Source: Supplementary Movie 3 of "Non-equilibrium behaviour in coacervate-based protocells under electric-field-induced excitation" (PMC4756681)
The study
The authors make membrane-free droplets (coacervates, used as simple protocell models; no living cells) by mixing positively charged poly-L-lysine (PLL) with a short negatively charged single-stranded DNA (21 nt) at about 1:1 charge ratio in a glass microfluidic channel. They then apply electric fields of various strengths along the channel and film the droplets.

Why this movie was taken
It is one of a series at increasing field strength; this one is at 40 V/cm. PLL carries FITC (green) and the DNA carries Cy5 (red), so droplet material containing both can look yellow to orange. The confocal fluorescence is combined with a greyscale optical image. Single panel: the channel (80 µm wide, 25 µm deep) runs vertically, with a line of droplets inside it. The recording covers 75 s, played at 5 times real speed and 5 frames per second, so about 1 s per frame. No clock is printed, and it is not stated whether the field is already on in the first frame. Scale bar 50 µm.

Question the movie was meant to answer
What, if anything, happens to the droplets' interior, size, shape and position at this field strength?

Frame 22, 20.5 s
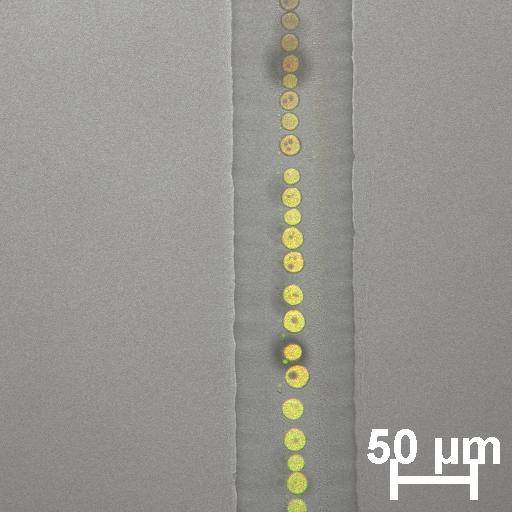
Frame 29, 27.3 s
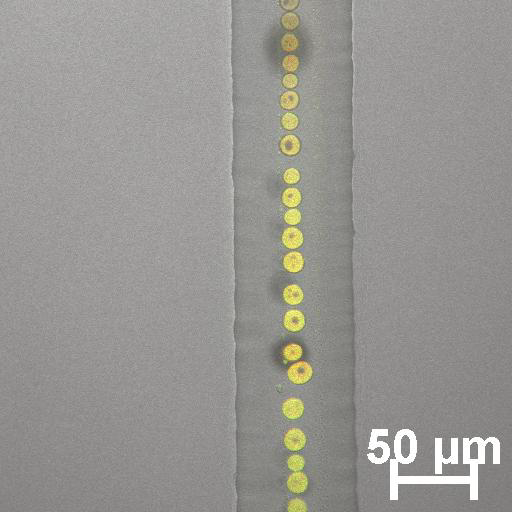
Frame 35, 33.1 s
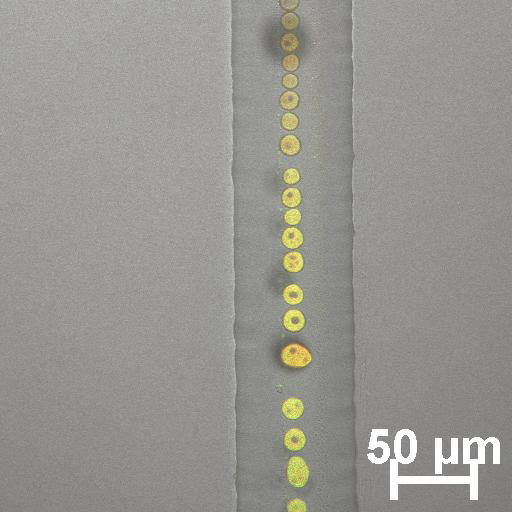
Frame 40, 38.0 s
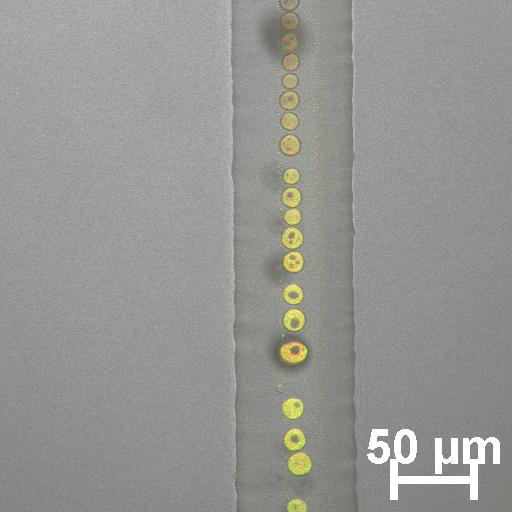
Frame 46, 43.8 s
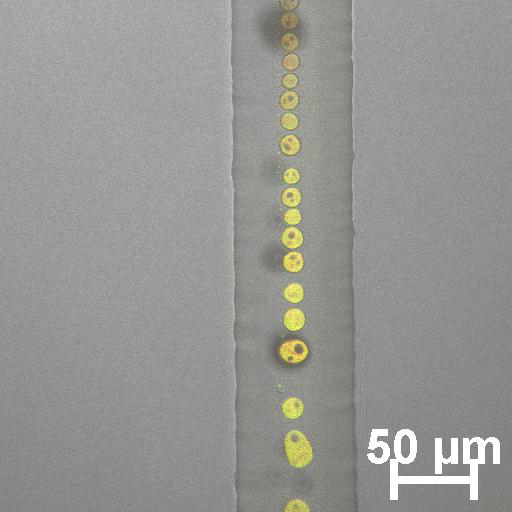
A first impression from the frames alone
Vacuole losses in neighbouring droplets may cluster in time, so venting could be coupled. The notes call the cycles 'out of step', but losses often share a frame or follow each other closely. The first vacuolated droplet, the large droplet beside it and the three-pocket droplet lose cavities one after another between 19.5 and 22.4 s. The first merged droplet and its neighbour both lose theirs at 38.0-39.0 s, and the next droplet along by 41.9 s. The first merged and newest fused droplets both lose cavities at 43.8-44.8 s. The first merged droplet and its near-side neighbour do so at 56.5-57.5 s, ending a cavity held for about 20 s. Other droplets keep their cavities at these times, so a frame-wide focus jump is unlikely. One guess is that expelled fluid, recoil or a brief change in local field or ions destabilises nearby shells. Because the first merged droplet vents every few seconds, some coincidences are expected by chance.

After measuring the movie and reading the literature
Droplet venting coincidences look like chance
Droplets in an electric field fill with watery pockets and empty them suddenly; among 19 clear emptyings in this movie, close neighbours emptied within about a second of each other 4 times, against about 3 expected by chance.

In an electric field these polylysine-DNA droplets take up water as internal pockets, which grow and then vanish abruptly. The first reader noticed that neighbours often lose pockets together and wondered whether one droplet's venting sets off the next. The decisive tests, a 50 Hz recording and controlled gaps, cannot be run on this movie; I could only count coincidences, and that test is weak: it would catch even complete entrainment about half the time.

The losses are really there. Pockets vanish by frames 22, 23 and 24 in three droplets, together at 41 in the merged droplet and its neighbour, at 44 in the next one along, and together again at 47 and 60. Other droplets keep theirs, so this is not a focus jump. At frame 47 one member of the pair had just fused and was clearing a cavity left by the fusion. The 22-23-24 run skips two intervening droplets.

No excess of coincidences was found. The small dark-ringed droplet and its merged product vent nine times between frames 12 and 60, so a neighbour's single loss often falls near one of those vents. Among 19 clear losses, neighbouring pairs coincide in the same frame twice (1.1 expected, p 0.29) and within one frame four times (3.2 expected, p 0.40). Around the busy droplet's vents, neighbours kept their pockets in 17 of 21 cases. Against this reading, the near-pair counts are slightly above the null mean, and one of 18 automatic-threshold combinations reached p 0.03, when the end of the movie was included. A general loss of pockets from about frame 64 is probably the field being switched off, which is inferred. Some neighbours moved by up to 0.9 px at vents, without a consistent direction.

At 50 and 70 V/cm, with 63 and 32 losses, near neighbours coincide no more than chance: 0 of 2 testable movies repeat the claim. One oddity remains: at 50 V/cm, 11 of 55 losses fall in frames 29-31 across the whole array. It was found after the fact, weakens when the upper droplets are left out, and has no counterpart at 40 or 70 V/cm. It is a lead for a shared disturbance, not evidence for neighbour coupling.

The source paper reports the cycles and describes release as stochastic; I found no passage on timing between droplets, and Figs 2 and 3 do not plot it. Popping vacuoles in DNA droplets and flow-coupled droplet breakup are the nearest relatives. The best reading is unsynchronised bursting with chance coincidences; the cause of each loss is untested and weak coupling is not excluded.

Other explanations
1) Neighbour coupling by expelled fluid, recoil or a local ion/field change (about 6%). For: same-frame pairs at frames 41 and 60 and the 22-23-24 run. Against: no near-pair excess at 40, 50 or 70 V/cm. In the 22-23-24 run the third droplet (y 262) is not next to the first two (y 353, 378): droplets at y about 295 and 322 lie between, and the latter kept its cavity. Neighbour displacement at vents has no consistent direction; most steps are within 0.5 px against a step SD of 0.35 px, but some are larger (up to 0.87 px at frame 17 and 0.71 px at frame 28 in the droplet drifting towards fusion, 0.5-0.9 px at frames 51 and 60, and 3.1 px in the relaxing fused droplet at frame 47), so a small recoil cannot be excluded.
2) A shared array-wide driver, such as a field or current fluctuation (about 6%). For: in the 50 V/cm movie 11 of 55 automatic losses fall in frames 29-31 against 7.6-7.9 expected for the busiest 3-frame window (p 0.005-0.019); within-1-frame pairs of all distances 113 against 92-95 (p 0.012-0.027); about eight of these losses are visible by eye. Against: post hoc; p 0.14-0.17 for the burst and 0.04-0.07 for the pairs when only droplets starting below y 120 are used; no such burst at 70 (p 0.77-0.80) or 40 V/cm (p 0.96-0.98); drift and background did not step there. Jitter of 4-6 frames left the p values similar, so a shared start time alone does not explain it.
3) Fusion-triggered loss at frame 47, for the fused droplet only (about 90%, by timing): its cavity goes one frame after fusion. Dropping that event leaves p 0.27-0.35 at lags 0-1.
4) Focus or frame artefact (about 1%): other droplets keep cavities in the same frames.
5) Field switched off from about frame 64 (inferred): cavities then vanish in most droplets, so late coincidences must be excluded.

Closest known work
Nearest: PMC4756681 (source, opened): same cycles, release described as stochastic; no passage found on timing between droplets. What my count adds is only a low-power negative test of that timing; nothing new is claimed.
PMC10275875 (passages opened): DNA nanostar droplets cut by enzymes show vacuole growth and popping at the surface, with recoil motion of the popping droplet. Same fill-and-pop cycle; differs in the driver (enzyme, not field), and the passages read do not address coupling between droplets.
PMC9372540 (passages opened): coacervate droplets in electric fields show dipolar chaining and electrohydrodynamic flow, so droplets can interact in a field; the passages read do not describe venting. Its reference list names Yin 2018 (Soft Matter, field-induced circulation and vacuolization), which I did not read.
PMC7562928 (passages opened): droplet breakup from adjacent interfaces in a microchannel can synchronise through flow. It shows hydrodynamic coupling is possible, but in a pump-driven oil-water system.
PMC11865504 (abstract only): oscillations of coacervate droplets within synthetic cells; not vacuole timing.

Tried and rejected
The first two void detectors and the third were swamped by droplet-edge blur and were replaced by a per-droplet adaptive mask, which gives near-zero voids in the 10 V/cm control for droplets at y above 145 (at most 0.035 of droplet area) but up to 0.093 near the top of the frame. Droplets above y 140-145 were therefore left out of the 40 V/cm statistics; they were included in the 50 and 70 V/cm statistics of a check, which may add false events there. Neighbour displacement and steps in background, brightness or drift were checked and show no consistent trigger. The 50 V/cm far-pair excess (124 against 96, p 0.002) weakened when field-on and field-off edges were trimmed (all pairs, p about 0.01-0.03) and to p 0.04-0.07 when upper droplets were dropped. 100 V/cm was viewed but not scored because droplets fragment and carry many vacuoles.

